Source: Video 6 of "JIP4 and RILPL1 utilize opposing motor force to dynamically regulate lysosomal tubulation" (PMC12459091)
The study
The authors damage lysosomes in cultured cells with the lysosomotropic agent LLOME and study a process they call LYTL, in which the kinase LRRK2 acts at damaged lysosomes and tubules form and are sorted into vesicles. They test which motor adaptor proteins and microtubule types are involved.

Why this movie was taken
It is part of live imaging of JIP4-labelled structures together with one class of microtubules. A live U2OS cell expresses 3xflag-LRRK2 (not visible), mNeonGreen-JIP4 (green; a motor adaptor that labels LYTL tubules and sorted material) and TagRFP-A1aY1 (magenta; a probe for tyrosinated microtubules). LLOME was given for 2 h before imaging. Single merged panel, after a text card. Stated timing: 105 s at 3 s per stack; the clock reads 100 s in the last usable frame. The caption says white arrowheads mark a sorted tubule. Probably a maximum projection from spinning-disk super-resolution microscopy (not stated for this movie). Scale bar 2 µm.

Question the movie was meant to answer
How do JIP4-labelled structures behave over time, and what is their spatial relation, if any, to tyrosinated microtubules?

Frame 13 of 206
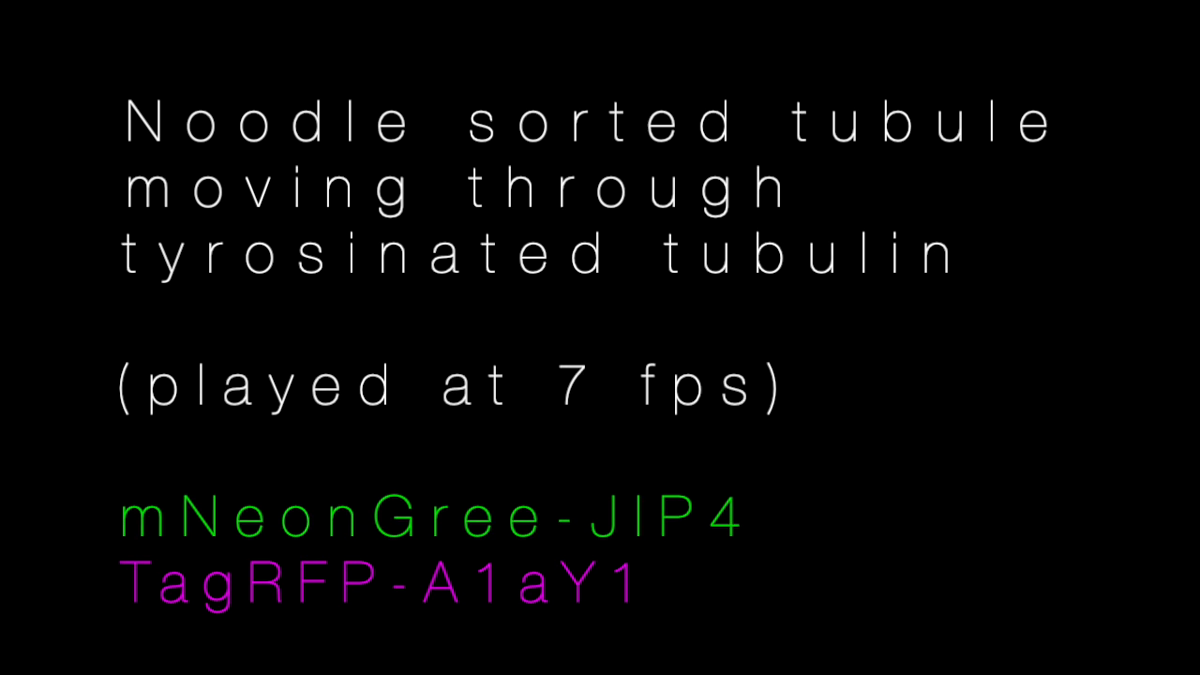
The system is the lysosome's response to membrane injury in a U2OS cell. LLOME enters lysosomes, where cathepsin C is known to convert it into membrane-disrupting polymers. In earlier work, LRRK2 recruited to such lysosomes phosphorylates Rab GTPases, including Rab10, and phospho-Rab10 brings in JIP4. JIP4 can bind both kinesin-1 and dynein–dynactin, so it can couple membrane to microtubule motors. Tubules then grow from the lysosome, and some break off as sorted carriers, probably moving membrane or cargo to other compartments.

The track matters because motors read tubulin modifications. Tyrosinated α-tubulin marks mostly younger, dynamic microtubules. Dynactin's p150 subunit favours it when dynein starts a run, whereas kinesin-1 tends to prefer modified, stable microtubules. With JIP4 and A1aY1 imaged together, the movie asks whether a carrier follows tyrosinated filaments in its path and its bends, or only crosses them, since in a dense network some overlap arises by chance.

No cell is visible yet: this is a title card, and its "noodle" sorted tubule "moving through" tyrosinated tubulin is the authors' description, still to be tested. From the protocol, the cell has had 2 h of LLOME, so damage and tubulation should already be under way, and the initial injury will not be seen.

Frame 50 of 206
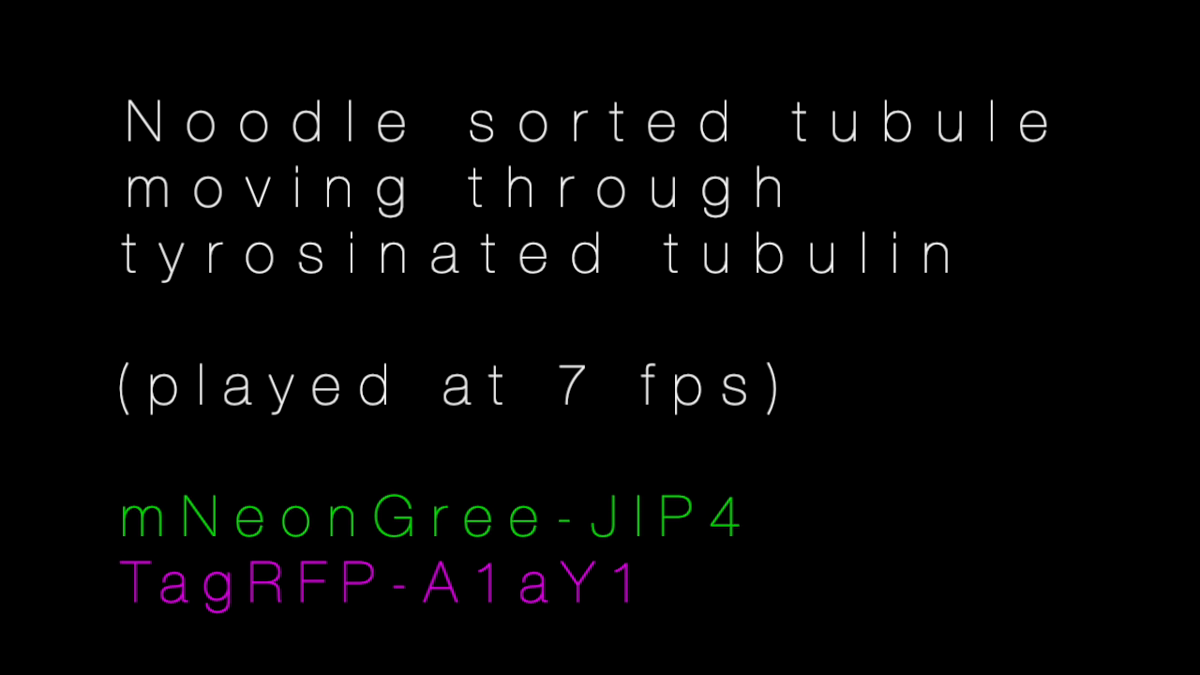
The cell has still not come into view: the title card is unchanged, so this interval says nothing about JIP4, its carriers or the microtubules, and no biological time can be read from it.

One limit of the two reporters is worth settling before the cell appears. JIP4 reports where the adaptor sits on membrane, not which motor is pulling, so a moving JIP4 tubule could be driven by dynein or by kinesin; direction would help only if the microtubule polarity or the cell centre could be identified. A1aY1 shows only tyrosinated filaments, so a carrier that leaves the labelled network might still be riding an unlabelled, detyrosinated microtubule. The strongest evidence for tyrosinated tracks would therefore be a tubule that bends along, or switches between, labelled filaments over several successive stacks.

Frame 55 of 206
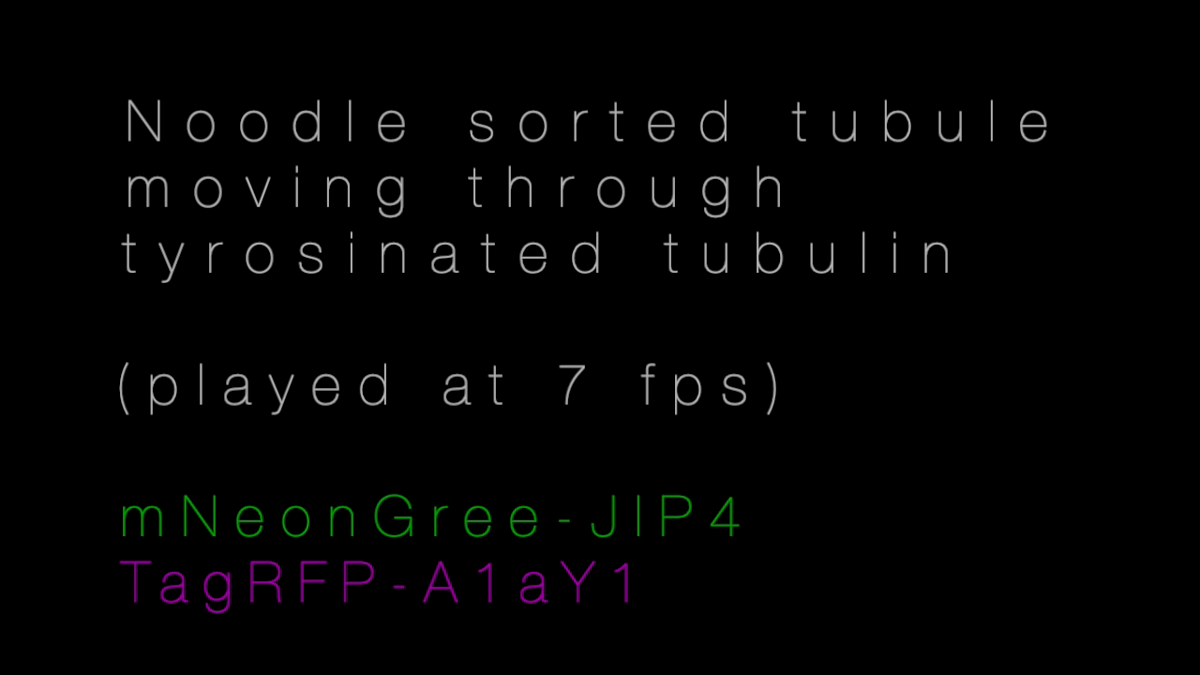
The cell is still out of view: the title card is only fading, and because this is an edit in the video, the dimming of the marker names says nothing about JIP4 or tyrosinated tubulin levels. No biological time has passed that can be read here.

The sampling does set what can be learned once the cell appears. Motor-driven carriers in cultured cells commonly run at about 0.5–1 µm per second, so with 3 s between stacks a JIP4 tubule in a full-speed run could shift 1.5–3 µm, comparable to the scale bar, and its route between stacks would have to be inferred. Slow gliding, pausing or bending would be followed much better. Dynamic microtubules also grow and shrink within seconds to minutes, so a tubule that changes shape could be moving along a filament or being carried by a filament that itself moves; the two labels would need to be compared stack by stack.

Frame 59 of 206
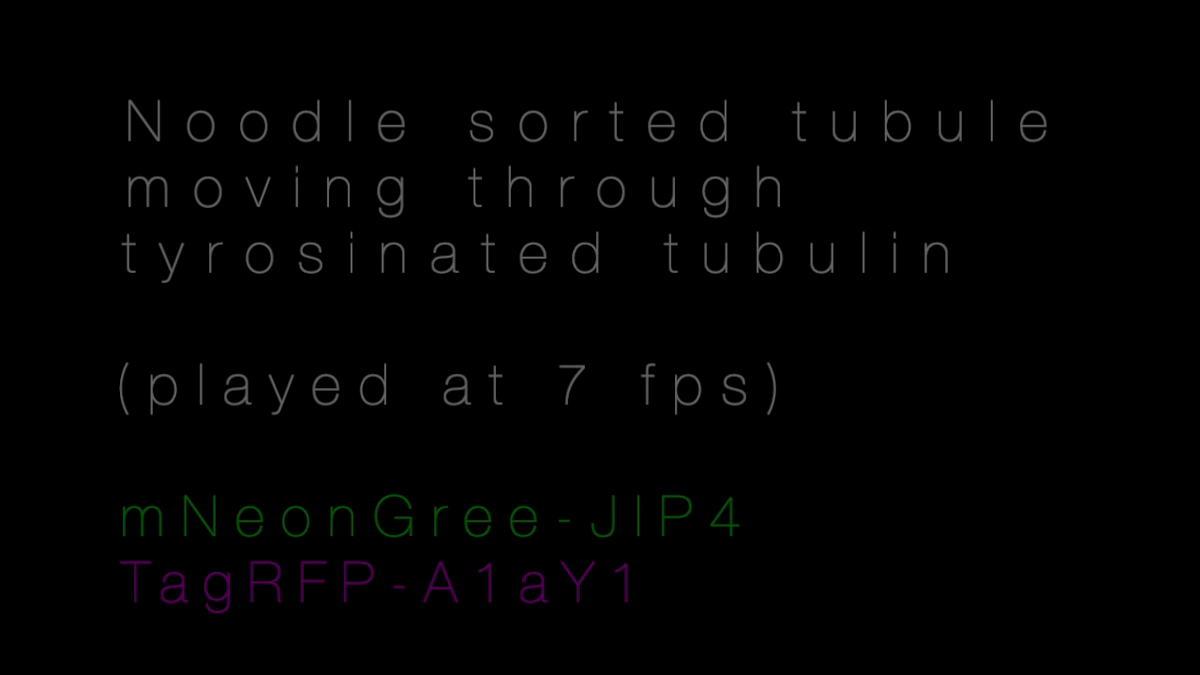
The cell remains out of view: the title card is only fading further, so neither JIP4 nor tyrosinated microtubules can be read, and the damage response has not been sampled over this interval.

One distinction will matter when the cell appears. A tubule still attached to its lysosome is held at its base, so motors pulling on its tip should stretch it, and it may recoil if they let go. A sorted tubule has been cut free, so it can move as a whole, with its rear end advancing too. The authors call this one sorted, but the scission may have happened before recording, and the lysosome itself carries no separate label here. Whole-body displacement, with no JIP4-positive link to a larger structure, would support that reading, though a thin neck lacking JIP4 could be missed.

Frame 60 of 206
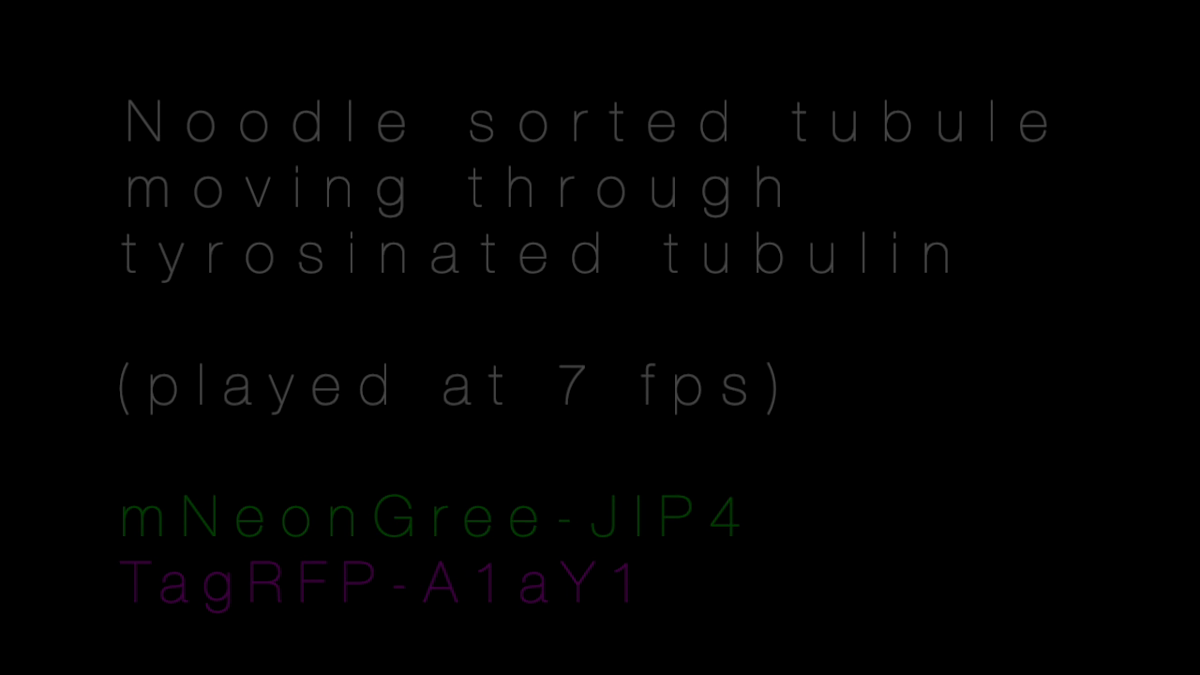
The cell has still not appeared: the title card has only dimmed by one more video frame, so the damage response, JIP4 and the tyrosinated microtubules remain unsampled and no biological time can be read.

One caution applies to whatever comes next. This cell carries introduced LRRK2 and tagged JIP4, and extra kinase and adaptor probably make JIP4-positive tubules more frequent or longer than they would be at native levels. The movie can therefore show how such a carrier behaves and where it lies relative to tyrosinated filaments, but not how common it is in an unmodified cell. With no undamaged cell alongside, it also cannot show by itself that LLOME caused the tubule to form.

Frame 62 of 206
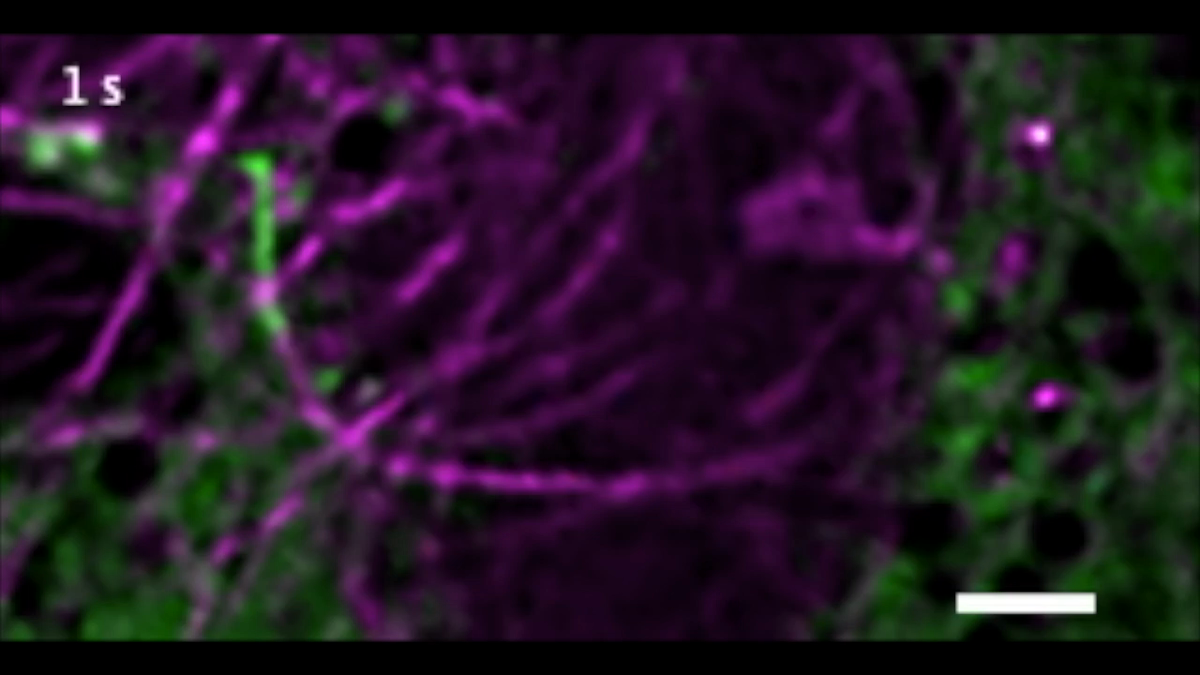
The damaged cell is now visible, and it already holds a JIP4-coated tubule about 2.8 µm long, so membrane was drawn out before recording began. The tubule lies beside a broad area with little JIP4, probably the nucleus with microtubules passing over or under it; the cytoplasm around it carries a hazier JIP4 signal, probably adaptor not concentrated on membrane.

The tubule's lower end meets a tyrosinated microtubule and lines up with its curved continuation, as expected if motors bound through JIP4 hold it there. A short tyrosinated filament from the nuclear side also reaches the tubule about 0.7 µm above that end, and the two labels overlap most strongly at this junction, so it may be a second hold. Most of the upper length has no obvious labelled filament beneath it and ends in a small hook, so that part may be free, bent, or on an unlabelled microtubule. In a projection, either overlap could also be a crossing at different heights.

No JIP4-positive link to a larger body is evident, which fits a sorted carrier, but one time point cannot show scission, direction or motor.

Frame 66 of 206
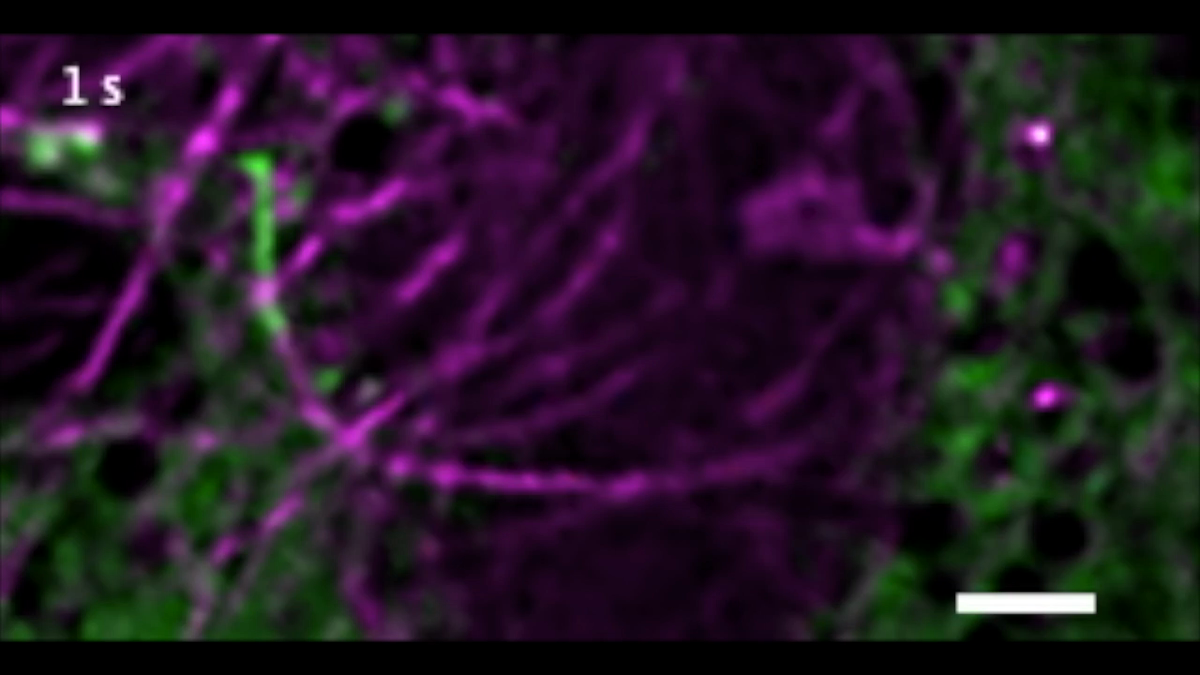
The JIP4 tubule and the tyrosinated microtubules have not changed, because the clock still reads 1 s and this is the same stack held on screen. The stillness therefore does not mean that the carrier is paused or tethered.

The held stack does set out a test for the next one. From the tubule's lower end, the tyrosinated filament curves for about 2 µm to a crossing where several labelled filaments meet, and another long one runs on from near there across the probable nuclear region. If motors linked to JIP4 are pulling that end along this track, the tubule should bend into the curve, and its hooked rear should follow if it is free. At the crossing it would have to continue, switch filament or stall. If the overlap is only chance, the tubule should drift off the filament or move across it.

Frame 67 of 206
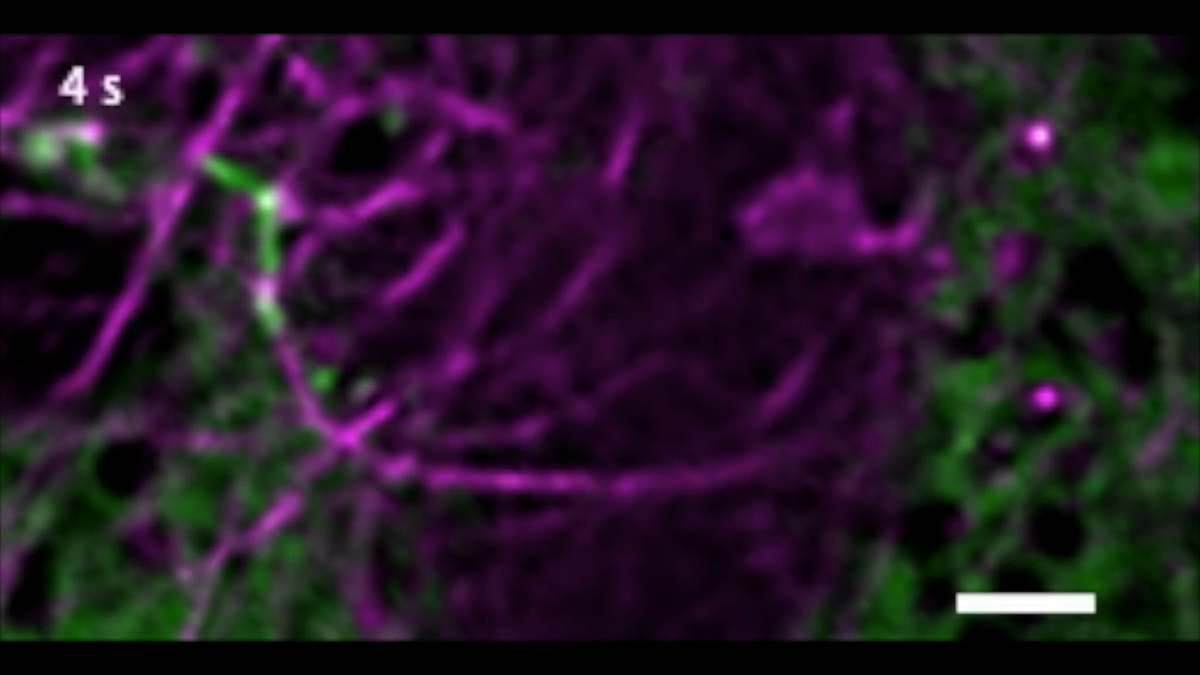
The tubule's upper end, not the lower one, is active: within 3 s the short hook has extended about 0.6 µm sideways and its tip now touches the thick tyrosinated microtubule nearby. The lower end stays at its filament, so the carrier spans two labelled tracks. Motors linked through JIP4 at the tip, with the other end held, would produce this shape. The JIP4-positive length rises from about 2.8 to 3.2 µm, which suggests stretching, although a hook tilted in depth would look shorter in projection.

The new sharp bend sits where tyrosinated tubulin overlaps JIP4, so a filament there may act as a pivot. Labelled filaments beside it have also shifted, so they may have pushed the membrane. The arm beyond the bend has no obvious labelled filament under it.

I earlier called the hooked end the rear; it is the end that advanced. With the lower end stationary, whole-body transport is not yet shown.

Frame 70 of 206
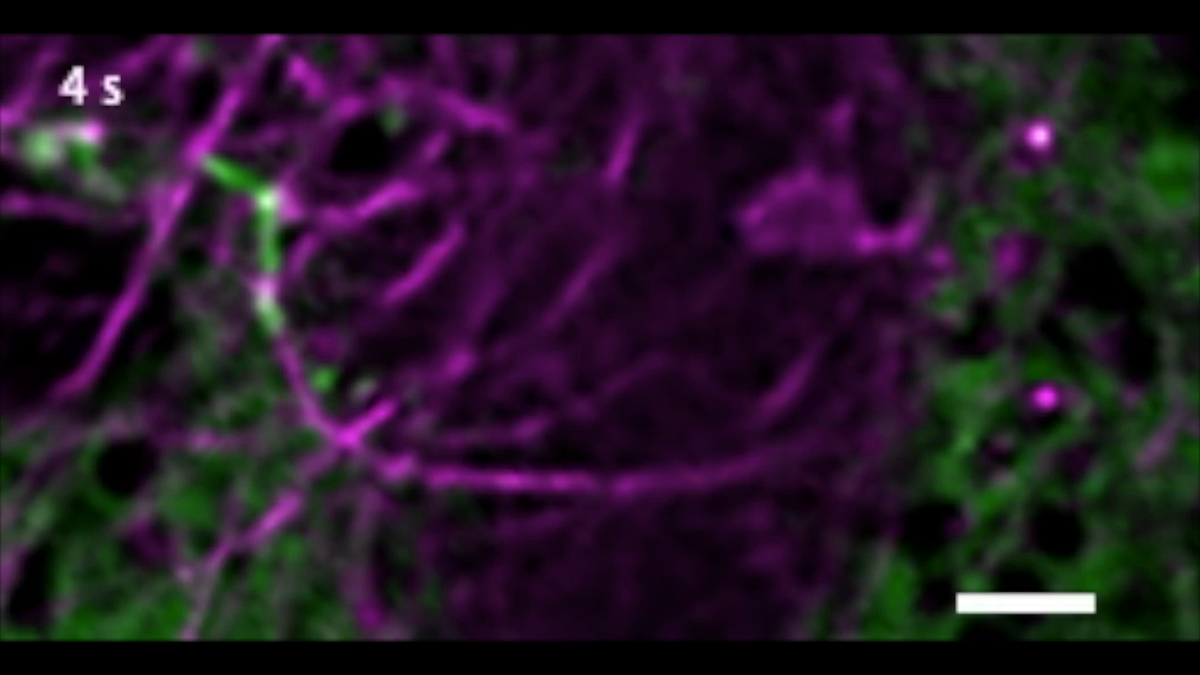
The JIP4 tubule and the tyrosinated microtubules are unchanged because the clock still reads 4 s and the same stack is being held, so this says nothing about whether the tip has stalled on the thick microtubule.

The held shape does suggest how the membrane is loaded. A membrane tubule under tension tends to straighten between its attachment points, yet this one has two nearly straight arms meeting at a sharp corner. It is therefore probably held at three places: the tip, the corner and the lower end, each overlapping tyrosinated tubulin in projection. If the corner is a real attachment, it should stay put while the tip moves; if it lets go, the tubule should straighten between its ends. If motors at the tip have engaged the thick microtubule, the tip should next turn and run along it, whereas a chance contact would let it cross toward the JIP4-rich cluster about 1.5 µm beyond.

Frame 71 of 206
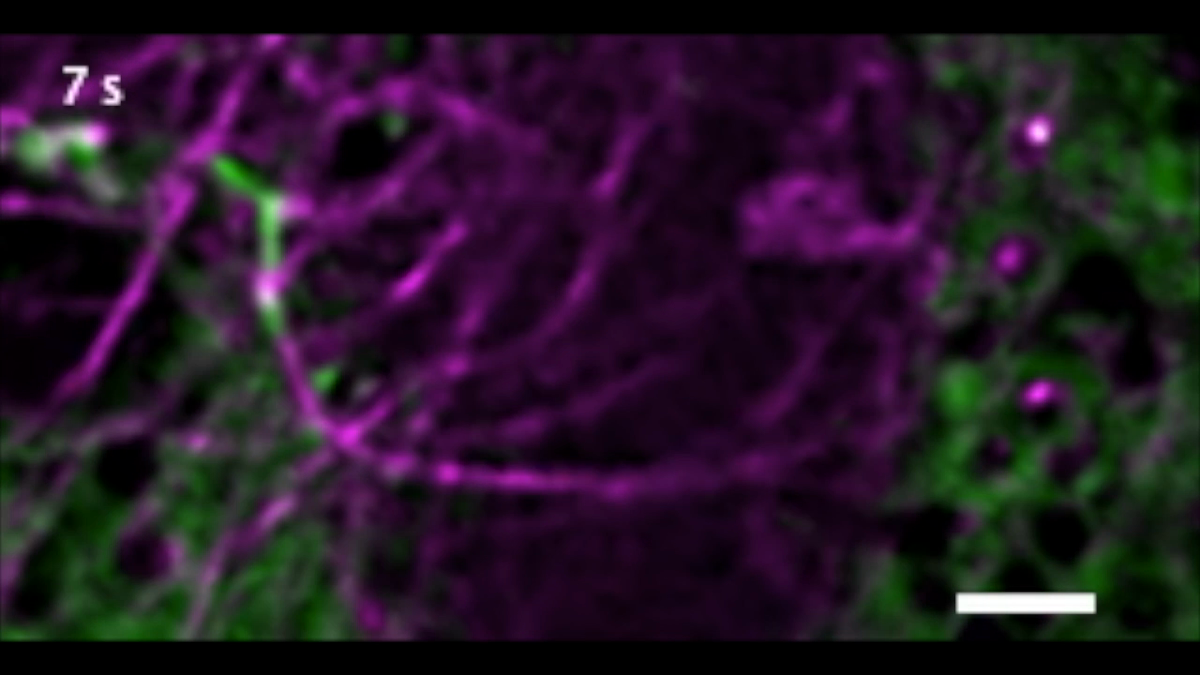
The JIP4 tubule is holding its bent shape rather than travelling: over these 3 s its corner and lower end stay in place, and its tip does not turn onto the thick tyrosinated microtubule. The tip instead sits slightly back, by perhaps 0.2 µm, leaving a narrow gap. That is close to the resolution limit, but it gives no support for motors having engaged there, so the earlier contact may have been brief or only an overlap in projection.

The persistent corner fits a real attachment, because a free membrane tubule under tension should straighten, and a tyrosinated filament from the nuclear side still ends on it. Partway down the lower arm, the second filament from the nuclear side, present since the first stack, keeps its contact and is brighter next to the tubule than it was 3 s earlier. The overlap there stays strong, so this junction may be another hold, or offer JIP4-linked motors another track. The lower end still lines up with its curved filament but has not advanced along it.

